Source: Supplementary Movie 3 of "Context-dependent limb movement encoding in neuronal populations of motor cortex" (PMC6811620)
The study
The authors train head-fixed mice to run on ladder wheels with regularly spaced rungs (1 cm) or irregularly spaced rungs (1 to 3 cm), track the right forelimb joints, and image neurons in layer 2/3 of the forelimb region of left primary motor cortex (M1) with a two-photon microscope.

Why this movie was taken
It shows the raw behaviour and the simultaneous calcium imaging in one example mouse. Top row: regular wheel; bottom row: irregular wheel, same mouse and same neuronal network. Left panels: infrared side view of the mouse on the wheel; its right forelimb carries tattooed joint markers. Right panels (M1): two-photon images of neurons carrying the ratiometric calcium sensor YC-Nano140 in a transgenic Thy1-ChR2 mouse; red overlay is the relative YFP/CFP ratio change (∆R/R), which rises with calcium. The cyan is presumably the sensor's fluorescence (not stated). Scale bars 50 µm. Imaging was at about 18 or 22 Hz; playback speed is not known here and no clock is printed.

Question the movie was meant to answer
What does the activity of these M1 neurons look like while the mouse moves on each wheel?

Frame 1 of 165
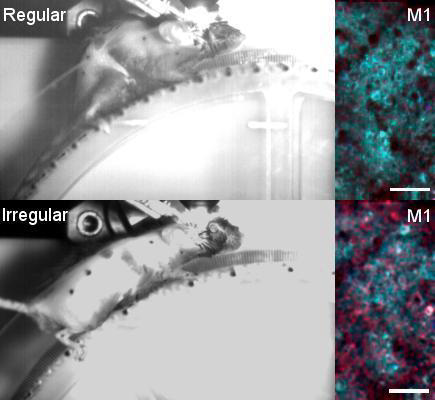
Layer 2/3 neurons in left M1 combine sensory and premotor input and drive the layer 5 cells that project, mostly crossed, to the spinal circuits of the right forelimb. From other work, spinal circuits can generate the basic stepping rhythm, while motor cortex matters most when each paw must be aimed. Regular rungs allow a repeated stride; irregular rungs should demand step-by-step adjustment, and the experiment asks how the same neurons behave under both. In YC-Nano140, calcium entering with spikes brings CFP and YFP closer, raising FRET and so ∆R/R. The signal outlasts the spikes, so it may blur activity within a stride.

On the regular wheel the mouse is hunched with its hindquarters tucked over the rungs, and the network is fairly quiet: sensor-filled cell bodies are visible, but ∆R/R is faint and scattered. On the irregular wheel the body is stretched, with a hind foot trailing at a rung and the tail held out behind, a posture suggesting mid-stride, though one frame cannot prove movement. Here ∆R/R is higher across much of the field, and one cell body near the edge stands out as probably active. The diffuse part may be neuropil activity, but ratio noise or a baseline difference could also contribute.

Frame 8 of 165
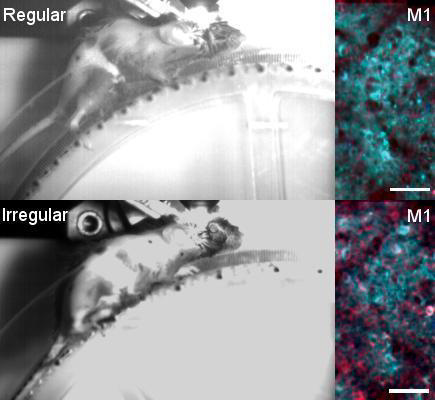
On the regular wheel the mouse goes from standing still to walking: posture and rungs barely change until the last two frames, when the hind limb opens out, the tail swings into view and the wheel turns back beneath it by nearly one rung spacing. M1 shows no clear population rise at this onset. Few cells may be recruited, or sensor kinetics may delay the signal; brain motion also shifts the image slightly here, so weak flickers in single cells are unreliable.

On the irregular wheel the tail swings up, then the mouse draws its trailing hindquarters forward while the wheel moves little. The earlier "mid-stride" reading now looks more like hind-foot repositioning. Only at the end does the wheel advance noticeably and a forepaw appear extended forward, probably starting a reach. The edge cell keeps a high ∆R/R throughout, suggesting sustained or repeated firing, or slow calcium decay. The diffuse signal persists too without following these movements, so a baseline or ratio-noise difference remains plausible.

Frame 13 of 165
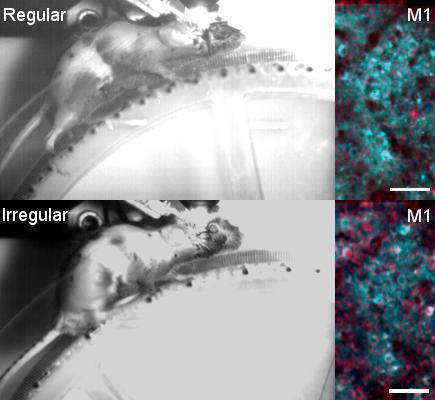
On the regular wheel the mouse is now in hind-limb stance: the foot travels back with the rungs by a little over one rung spacing while the leg extends behind the body, as expected if it is pushing the wheel. M1 shows only a small diffuse rise as walking gets under way, and the image also shifts slightly here. One cell-sized spot builds up ∆R/R over about five frames and is brightest at the end. That gradual build-up looks more like calcium entering a firing neuron than a noise flicker.

On the irregular wheel the movement is more broken up. The wheel turns back early and then almost stops, with the extended forepaw apparently at a rung. The back arches, and the hind foot swings forward abruptly at the end to land near a rung well ahead. The pause may reflect support and foot placement, though one stride cannot tie it to rung spacing. The edge cell active from the start begins to dim, while a different neuron at the opposite edge brightens sharply by the end. Diffuse ∆R/R eases slightly through both pause and swing, so one cell is being recruited while the rest of the field settles.

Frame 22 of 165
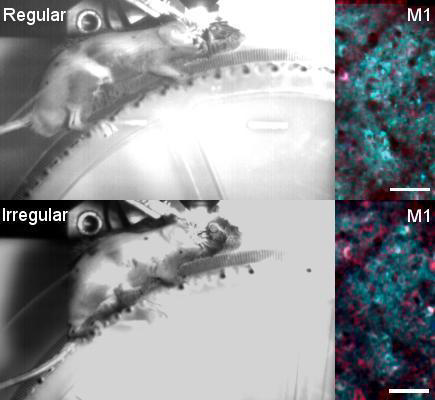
On the regular wheel the mouse completes a smooth stride. The right hind foot leaves its rung, swings forward and lands under the trunk; it then bears weight while the forepaw reaches ahead to a new rung and the body lengthens. The cell-sized spot from the previous note decays gradually over these frames, the time course expected of a single calcium transient. A different neuron at the field edge brightens as the hind foot lands and is nearly at its plateau before the right forepaw lifts. Its rise therefore begins too early to be feedback from that reach, though preparation or the hind-limb step could drive it. Most of the population stays quiet.

On the irregular wheel the diffuse ∆R/R falls clearly although the mouse covers more than two centimetres of wheel. The forepaw reaches early as the wheel turns, then the wheel slows to a stop while the hindquarters draw forward and hunch. A hind foot now shows below the rung line, either slipped between rungs or the far foot seen past them. The neuron active since the start fades toward background, whereas the one recruited in the previous step and another at the far edge stay high through reach and pause. Different cells thus carry the activity as time passes, and the network is quieting from whatever raised it before the clip.

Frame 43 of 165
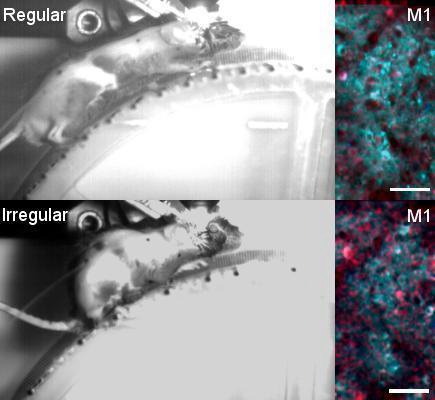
On the irregular wheel the mouse looks as if it is recovering from a missed step. The foot below the rung line hangs lower, its leg clearly through the gap, then is pulled up and out; this favours the earlier slip reading, though which leg it is remains unclear. The wheel first turns back, rolls the opposite way by less than a large rung gap, then advances again, while the tail lifts, probably for balance. The mouse gathers its hindquarters and extends a forepaw. As that rollback ends a cell in mid-field becomes active within a few frames and stays so, and the edge neuron brightens further during the next advance. These cells may carry corrective or reach-related signals, or feedback from the slip; calcium lag prevents choosing. Diffuse ∆R/R first reaches its lowest level and then climbs, so a fixed baseline offset cannot explain it.

On the regular wheel the mouse first lets the wheel slip back by just over half a rung, then drives it through about six rungs with repeated hind-limb swings and forelimb reaches. The edge neuron stays bright throughout, weakening the idea that it marks one reach. A second cell brightens in the later part, but most stay quiet, so the small rollback recruits little.

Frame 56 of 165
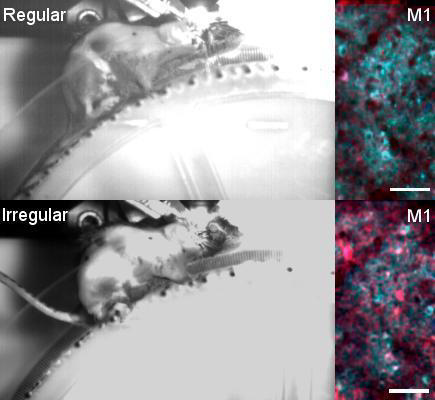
On the irregular wheel the M1 population becomes broadly active around a right-forelimb reach, and stays so as the mouse then loses ground. The far forepaw is extended while the wheel advances, and the right forelimb reaches toward a rung as the advance slows. Diffuse ∆R/R begins to climb at this point, shortly before the wheel turns around, and peaks during the rollback, about half as high again as before the climb. Because the rise starts first, rollback cannot have triggered it, though it may help sustain it. The wheel returns almost to its starting position, leaving the mouse hunched with its forelimbs under the chest. The edge and first mid-field neurons are near the top of the display scale, an upper-field neuron joins with the population, and a second mid-field neuron brightens during the rollback. These cells may carry reach commands, contact feedback, correction or heightened arousal.

On the regular wheel the hind limb pushes off, trails, swings forward to land under the trunk, pushes off again and begins another swing, turning the wheel through almost six rungs. The recently active second cell dims, while the edge neuron dips and then recovers, and no broad rise follows. Vigorous stepping alone therefore does not explain the irregular-wheel increase, though separate recordings may differ in baseline.

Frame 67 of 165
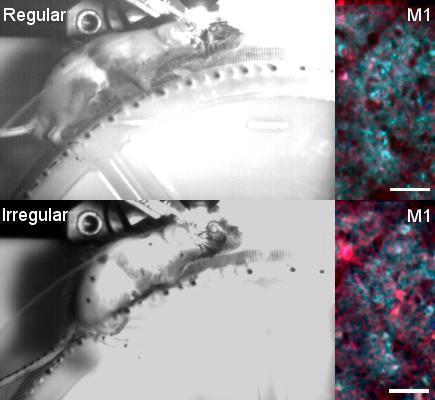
On the irregular wheel M1 stays highly active while the mouse crouches and makes only halting progress, so this activity is not a simple readout of stepping speed. The hindquarters stay gathered as the wheel advances in two short bursts with a pause between them, about 1.4 cm in all, and the tail sinks. The second mid-field neuron, already recruited during the rollback, reaches a plateau early in this crouch and remains bright beside the first mid-field neuron and the edge neuron. The upper-field neuron, by contrast, drops out after the pause. The sustained cells could reflect postural effort, preparation for the next forelimb movement, or calcium left from the earlier failed step. Near the end the body lengthens and the rump drops, with what looks like a hind foot below the rung line, probably a second slip, which comes too late to explain that recruitment. Diffuse ∆R/R eases slightly and then levels off.

On the regular wheel the planted hind foot supports the mouse while a forepaw reaches and the wheel almost stops; the hind limb then extends and drives the wheel through about three rungs. The edge neuron brightens through the push, and diffuse ∆R/R rises only a little afterwards while the sensor image is dim, so part of that may be focus. Propulsion and population recruitment again look separable.

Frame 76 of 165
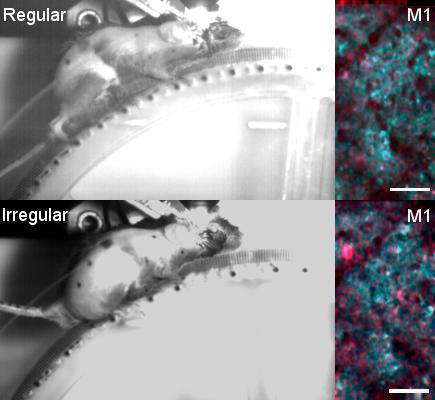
On the irregular wheel the M1 population is coming down from its high state as the mouse regains footing. The mouse pulls the low hind foot up to a rung and extends a forelimb. The wheel then advances by less than a large rung gap and nearly stops, while the tail lifts, probably for balance. The two mid-field neurons stay bright during the reach but dim as the wheel advances, the more recent one first, and diffuse ∆R/R eases too. Their firing has probably dropped and calcium is being cleared. The edge neuron stays bright, so the network is not simply shutting off together. The second apparent slip is followed by at most a small, brief bump before this fall: a hind-foot slip alone may be a weak drive to forelimb M1, or this was only a brief repositioning.

On the regular wheel the hind foot swings forward, a forepaw reaches and lands, and the hind limb trails again before the wheel almost stops. The edge neuron dims modestly but persists, with no broad recruitment, even during the reach.

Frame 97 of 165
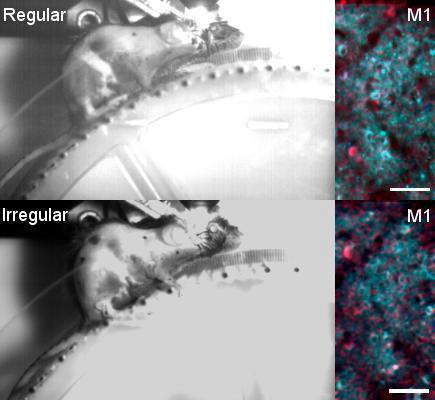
On the regular wheel, M1 recruits individual neurons while the mouse keeps stepping. Two cells at different edges of the field brighten within a few frames of each other during a hind-limb push, then climb further through the next swing, reach and push, and are bright by the end. One appears ring-shaped at times, as expected if the sensor is excluded from the nucleus, which supports real somatic calcium rather than noise. With no broad rise, this looks like sparse recruitment, and the buildup across a stride suggests repeated firing or slow calcium summation.

On the irregular wheel, the mouse loses about 1.4 cm in a fast rollback and then regains it: it reaches, extends a hind limb back, gathers itself and brings a forepaw to a rung, so the rungs finish almost where they began. During the rollback one neuron in the lower field brightens abruptly and stays active as the wheel advances again. The remaining mid-field neuron meanwhile fades and diffuse ∆R/R eases. A sizeable rollback and renewed reaching thus recruit one cell here without restoring the earlier high state. The edge neuron persists, dimming slightly.

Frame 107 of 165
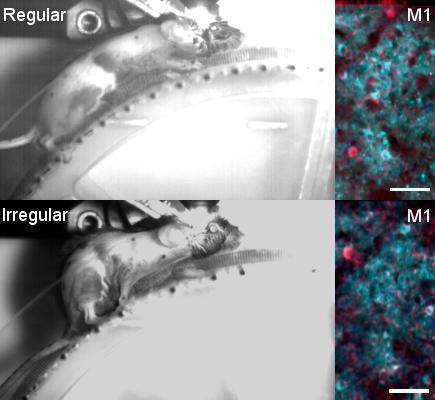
On the irregular wheel the mouse turns a reach into forward progress, and M1 does not return to its earlier high state. The forepaw leaves its rung and extends ahead, the hind foot supports the gathered hindquarters, and the body then lengthens as the rungs travel back by about two centimetres, fastest toward the end. Diffuse ∆R/R eases further during this effective step. Population recruitment therefore does not follow propulsion itself, although slow calcium decay could hide brief firing. A neuron at the far edge, active when the clip began, brightens moderately again, and the lower-field cell fades, so individual cells still change while the population quiets. The long-active edge neuron stays bright, so its activity does not separate stalled from successful steps.

On the regular wheel the forepaw reaches to a new rung, then the hind limb extends far back and the wheel turns through about three rungs. The two recently recruited edge neurons stay bright through both reach and push. This supports real, sustained calcium but argues against a signal confined to one stride phase. No broad population rise accompanies them.

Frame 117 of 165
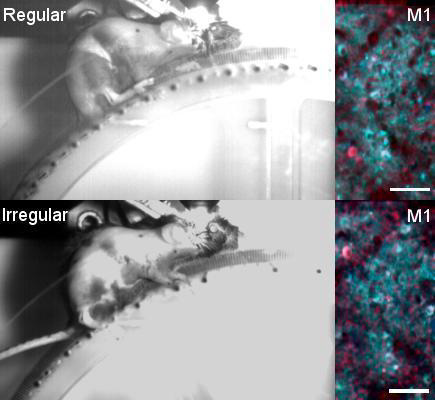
On the irregular wheel M1 begins to rise modestly as the mouse completes an aimed forelimb step. The right forepaw lifts from a rung near the hind foot, swings quickly to one well ahead, and stays with it as the rungs travel back by roughly one gap and then slow. Scattered ∆R/R becomes more widespread from about the landing onward, though without reaching its earlier high level or clearly recruiting new cells. The timing fits reach commands or contact feedback seen through a slow sensor, but noise or brain motion could contribute. The edge neuron persists and looks ring-shaped at the end, supporting somatic calcium.

On the regular wheel the hind limb stays fully extended in late stance, then rapidly lifts, folds under the body and lands close to the forelimb, as the body shortens. Through this swing one of the two edge neurons fades while the other remains bright, so they are not simply driven together. Again no broad rise follows, although the hind-limb movement is large.

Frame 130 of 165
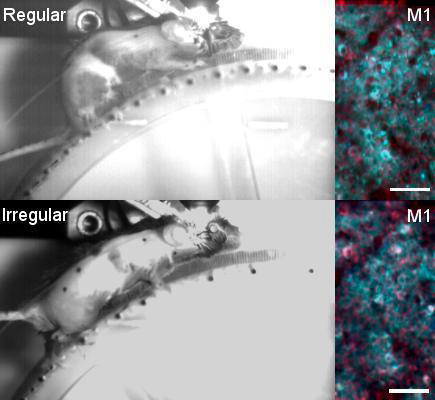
On the irregular wheel, active neurons change over while the mouse turns a secure forelimb step into propulsion. A forepaw reaches another rung and travels back with it. The body then lengthens and a hind limb extends far behind as the wheel turns by nearly a large rung gap, fastest in bursts during the push. The long-active edge neuron dims, while the upper-field neuron that joined the earlier surge brightens gradually again and stays visible through the push. Firing has probably fallen in one cell and risen in the other, though tissue moving out of focus could exaggerate the dimming. The returning cell may carry limb-load feedback or forelimb commands; sensor lag prevents choosing. Diffuse ∆R/R stays modestly raised, without the earlier surge.

On the regular wheel, the hind foot plants, the forelimb reaches and the wheel advances modestly. The remaining bright neuron fades gradually to a faint ring, as expected if calcium is cleared after firing drops. No broad recruitment replaces it, so stepping continues without sustained activity in that cell.

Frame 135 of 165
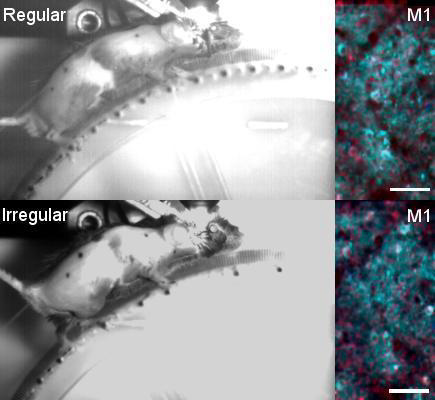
On the irregular wheel the mouse loses ground again, but M1 does not repeat its earlier surge. The rungs roll the opposite way, slowly and then faster, by about one small gap. Meanwhile the hips and tail rise, and a hind limb becomes visible looped below the rung line, probably being lifted or recovered between rungs. A forepaw may also dip briefly below its rung. The mouse has thus lost part of the progress from its last push. The edge neuron drops to near background, the upper-field neuron fades, and diffuse ∆R/R eases. A rollback alone therefore seems insufficient to recruit the population; the earlier rise may have needed a demanding reach or higher arousal. A delayed response remains possible.

On the regular wheel the hind limb extends from under the trunk to push the wheel back by almost two rungs, while the forelimb stays ahead. The faint ring-shaped neuron persists at a low, steady level, as expected of lingering calcium or occasional firing, so propulsion again proceeds without broad recruitment.

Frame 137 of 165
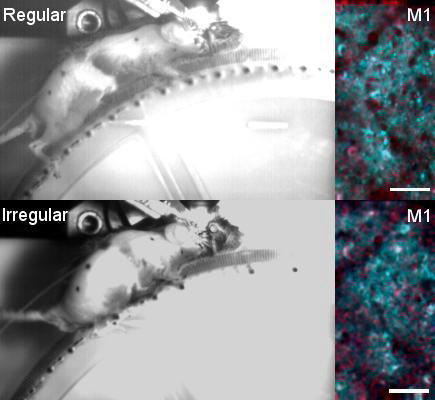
On the irregular wheel the mouse continues to lose ground while recovering its hindquarters, and M1 still shows no population surge. The rungs roll the opposite way by about half a small gap, more slowly at the end. The hind limb looped below the rung line is drawn up, the rump settles, the back arches and the tail drops to horizontal. This supports recovery of a limb between rungs and leaves the mouse gathered, probably more stably supported. Diffuse ∆R/R stays level and the edge neuron is barely above background, so rollback with hind-limb recovery again seems a weak drive to this forelimb network, though a slow response could still follow.

On the regular wheel the hind limb extends further in stance as the wheel turns by just over one rung spacing, while a forepaw extends forward midway and then appears near a rung. The ring-shaped neuron stays faint without a clear change, and no other recruitment accompanies this push.

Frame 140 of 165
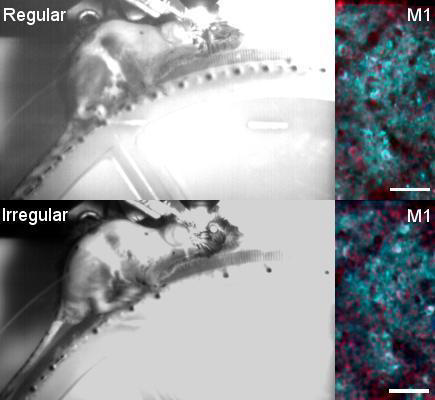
On the irregular wheel, the mouse turns its recovery into forward progress without a broad M1 surge. The rungs almost pause and then run back faster, by nearly one small gap. A forepaw travels with its rung, as expected if that forelimb is bearing load, and the hind limb then swings abruptly under the trunk toward the forelimb as the back arches. The edge neuron stays close to background, but the first mid-field neuron, silent since the earlier surge faded, begins to brighten at the end. It could respond to limb loading, prepare the next movement, or reflect the preceding rollback through a slow sensor. Diffuse ∆R/R stays level, so this recovery step recruits little else within the sensor's response time.

On the regular wheel, the hind limb extends into late stance as the wheel slows. It then swings quickly under the body, while the rungs travel back by just over one spacing in all. The ring-shaped neuron remains faint and changes little, with no clear link to the swing.

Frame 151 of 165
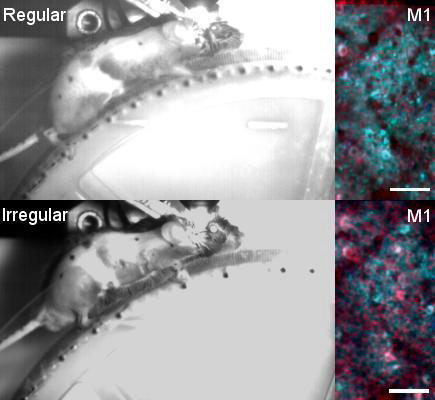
On the irregular wheel M1 surges again, this time around an aimed forelimb step that succeeds. The gathered hind limb supports the mouse while a forepaw lifts from a rung near the hind foot, swings forward and reaches a rung well ahead. The body then lengthens and the wheel, slow during the reach, turns fast. The mid-field neuron, one of the cells bright in the first surge, climbs before the paw lifts; the edge neuron partly returns, and a lower-field cell and diffuse ∆R/R rise late in the reach and at landing. Early recruitment could reflect reach preparation, and later signal contact or load feedback; but calcium lag leaves a delayed response to the preceding rollback possible. Dimming of the sensor image late in the reach suggests that tissue motion adds to the diffuse part. The first surge also began as the right forelimb reached, so the two share a reach rather than a failure.

On the regular wheel a comparable reach and a full hind-limb push turn the wheel through almost three rungs, yet recruitment stays sparse: one ring-shaped edge neuron, not the faint one of the previous frames, brightens at the end. Matching the sensor images suggests it is the same neuron as the irregular wheel's long-active edge cell.

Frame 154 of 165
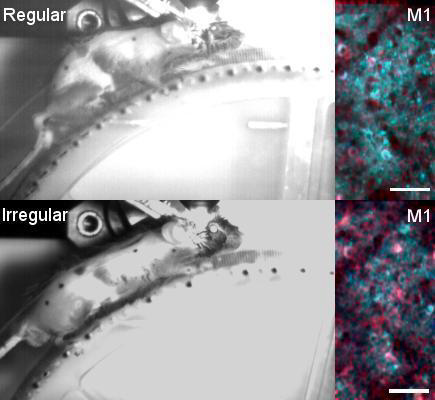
On the irregular wheel the raised M1 state outlasts the landing, while the active cells partly change over. The mouse is in stance: the forepaw travels back with its rung as the wheel turns by a little more than one small gap, slowing throughout, while the body lengthens and the rump drops. At the end the forelimb appears off that rung and extended forward, probably starting another reach. The upper-field neuron, already seen in the first surge, becomes strongly active before this lift and stays so, and the lower-field cell remains bright. The edge neuron dims at the end and the mid-field neuron eases slightly. The upper-field cell could carry load feedback or reach preparation; calcium lag prevents choosing. Its return shows that the two surges share members rather than recruiting separate sets. Diffuse ∆R/R stays high after the sensor image has recovered, so the surge was neither confined to the swing nor only tissue motion.

On the regular wheel the hind limb extends far back and drives the wheel about one and a half rungs. The newly active ring-shaped edge neuron stays bright through most of this push, then dims briefly, without broad recruitment.

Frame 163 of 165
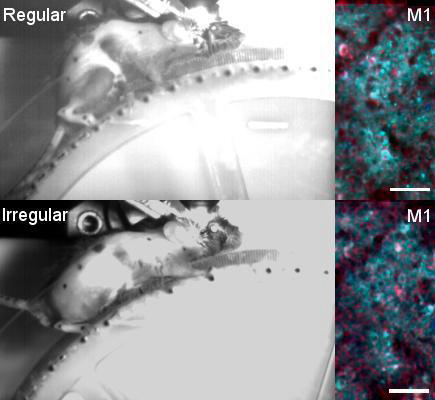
On the irregular wheel the M1 surge subsides as the mouse loses ground, arguing against rollback itself driving it. The forepaw reaches into the gap ahead, then draws back to its rung, probably an aborted or missed reach. The wheel, still advancing slowly, reverses and rolls back by about one and a half small gaps before barely advancing again. Meanwhile the trailing hind foot is brought up to nearer rungs, the back arches and the tail rises, as expected in bracing. Diffuse ∆R/R begins to fall as the wheel reverses and is clearly lower by the end. The upper-field and mid-field neurons persist but dim, and a lower cell fades, so firing has probably dropped while calcium clears at different rates. A delayed response to the failed reach remains possible.

On the regular wheel the hind foot swings under the trunk, the forepaw reaches and lands, and the hind limb pushes the wheel quickly. The ring-shaped edge neuron stays active throughout and is brightest at the end, so its activity spans the stride without population recruitment.

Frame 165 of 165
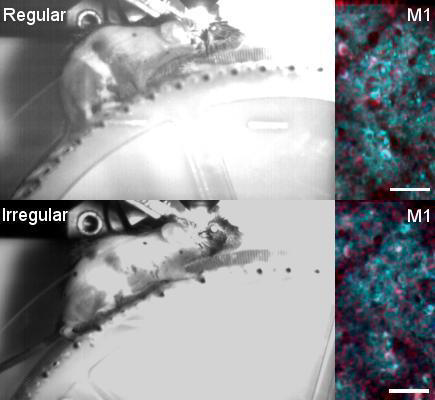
On the irregular wheel M1 settles further as the mouse regains its footing after the rollback, so gathering the hindquarters recruits no new activity. The rungs creep back toward the tail by about a third of a small gap, slowing, while the trailing hind foot tucks in, the back rounds and the tail drops. The mid-field neuron dims further, the upper-field cell persists weakly, and diffuse ∆R/R remains low, as expected if firing has dropped and calcium is being cleared.

On the regular wheel the hind foot swings from late stance to under the trunk as the wheel turns back by about three-quarters of a rung spacing. The ring-shaped neuron dims slightly at the end without broad recruitment.

Overall, stepping on regular rungs covers about 52 cm with mainly sparse activity, whereas the irregular wheel, with about 14 cm of net progress, shows two population surges. Both begin around a right-forelimb reach, one followed by a rollback and one by a successful push, and they share neurons. Demand for aimed limb placement probably contributes, but other reaches evoked little, and one mouse, slow calcium signals, tissue motion and possible arousal differences leave the cause unsettled.

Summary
Layer 2/3 neurons of left forelimb M1 combine sensory and premotor input and influence descending control of the right forelimb, while spinal circuits can generate much of the basic stepping rhythm. YC-Nano140 reports calcium that outlasts spikes, so firing within a stride may blur. Without a clock, frame numbers serve as times.

On the regular wheel the mouse started walking by frame 8, then alternated forelimb reaches with hind-limb pushes, covering about 52 cm with only brief, small reversals. Diffuse ∆R/R rose a little as walking began. A few neurons took turns being active, two strongly around frames 83–120, without a large broad rise.

On the irregular wheel stepping was broken by pauses, rollbacks and probable foot slips, with about 14 cm net progress. M1 started raised and fell to its lowest by about frame 25. Single neurons were recruited from 35, and a broad surge began at 46–47 during a right-forelimb reach, just before the wheel rolled back; it peaked at 52, stayed high to 70 and eased to 107. Activity rose modestly by 117. A second surge began at about 147, around a successful reach, peaked at 152–155 and subsided through the later rollback by 165. The surges shared neurons.

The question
The movie answers partly. On the regular wheel, M1 activity looks sparse: single neurons stay bright across several stride phases while most remain quiet (frames 19–45, 83–120, 151–163). On the irregular wheel, active cell bodies and diffuse ∆R/R are often more widespread, but the level fluctuates: high at 52, low at 107 and 140, high again at 151–155. Neither wheel speed, rollback nor reaching alone predicts it. The irregular field already looked higher in frame 1 but later fell below the regular one, so a fixed baseline offset is not enough; arousal may differ. One mouse, brief clips, slow calcium and tissue motion prevent concluding that rung spacing causes the difference or that neurons encode particular movements.

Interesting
1. Both surges began around a right-forelimb reach, one followed by a rollback (49–56) and one by a successful push (150–154), while rollbacks at 80–84, 132–137 and 158–161 evoked none. Reach effort, contact or arousal might drive recruitment, rather than error itself; other reaches, as at 111, evoked little. Confidence is low with two events; align many slips and reaches to deconvolved activity, with pupil size and whisking as arousal measures.

2. Some cells were active on one wheel only: the mid-field and upper-field neurons that joined both irregular-wheel surges stayed quiet on the regular wheel, and a lower-edge regular-wheel cell at 85–120 showed little on the irregular wheel. Others were shared: the sensor images align closely, and the irregular wheel's long-active edge neuron is probably the ring-shaped cell active on the regular wheel from 151. The network may form overlapping, context-dependent ensembles. Confidence is moderate for these clips, low as a rule; alternate wheels repeatedly within a session.

3. That edge neuron switched on at about 12 on the irregular wheel, was brightest through reaches, pauses and slips at 43–90, sank to near background by 136–140 and partly returned with the second surge. It may carry posture or behavioural state, or clear calcium slowly. Persistence is fairly certain, its cause is not; pair imaging with juxtacellular recording, or use a faster sensor with motion correction.

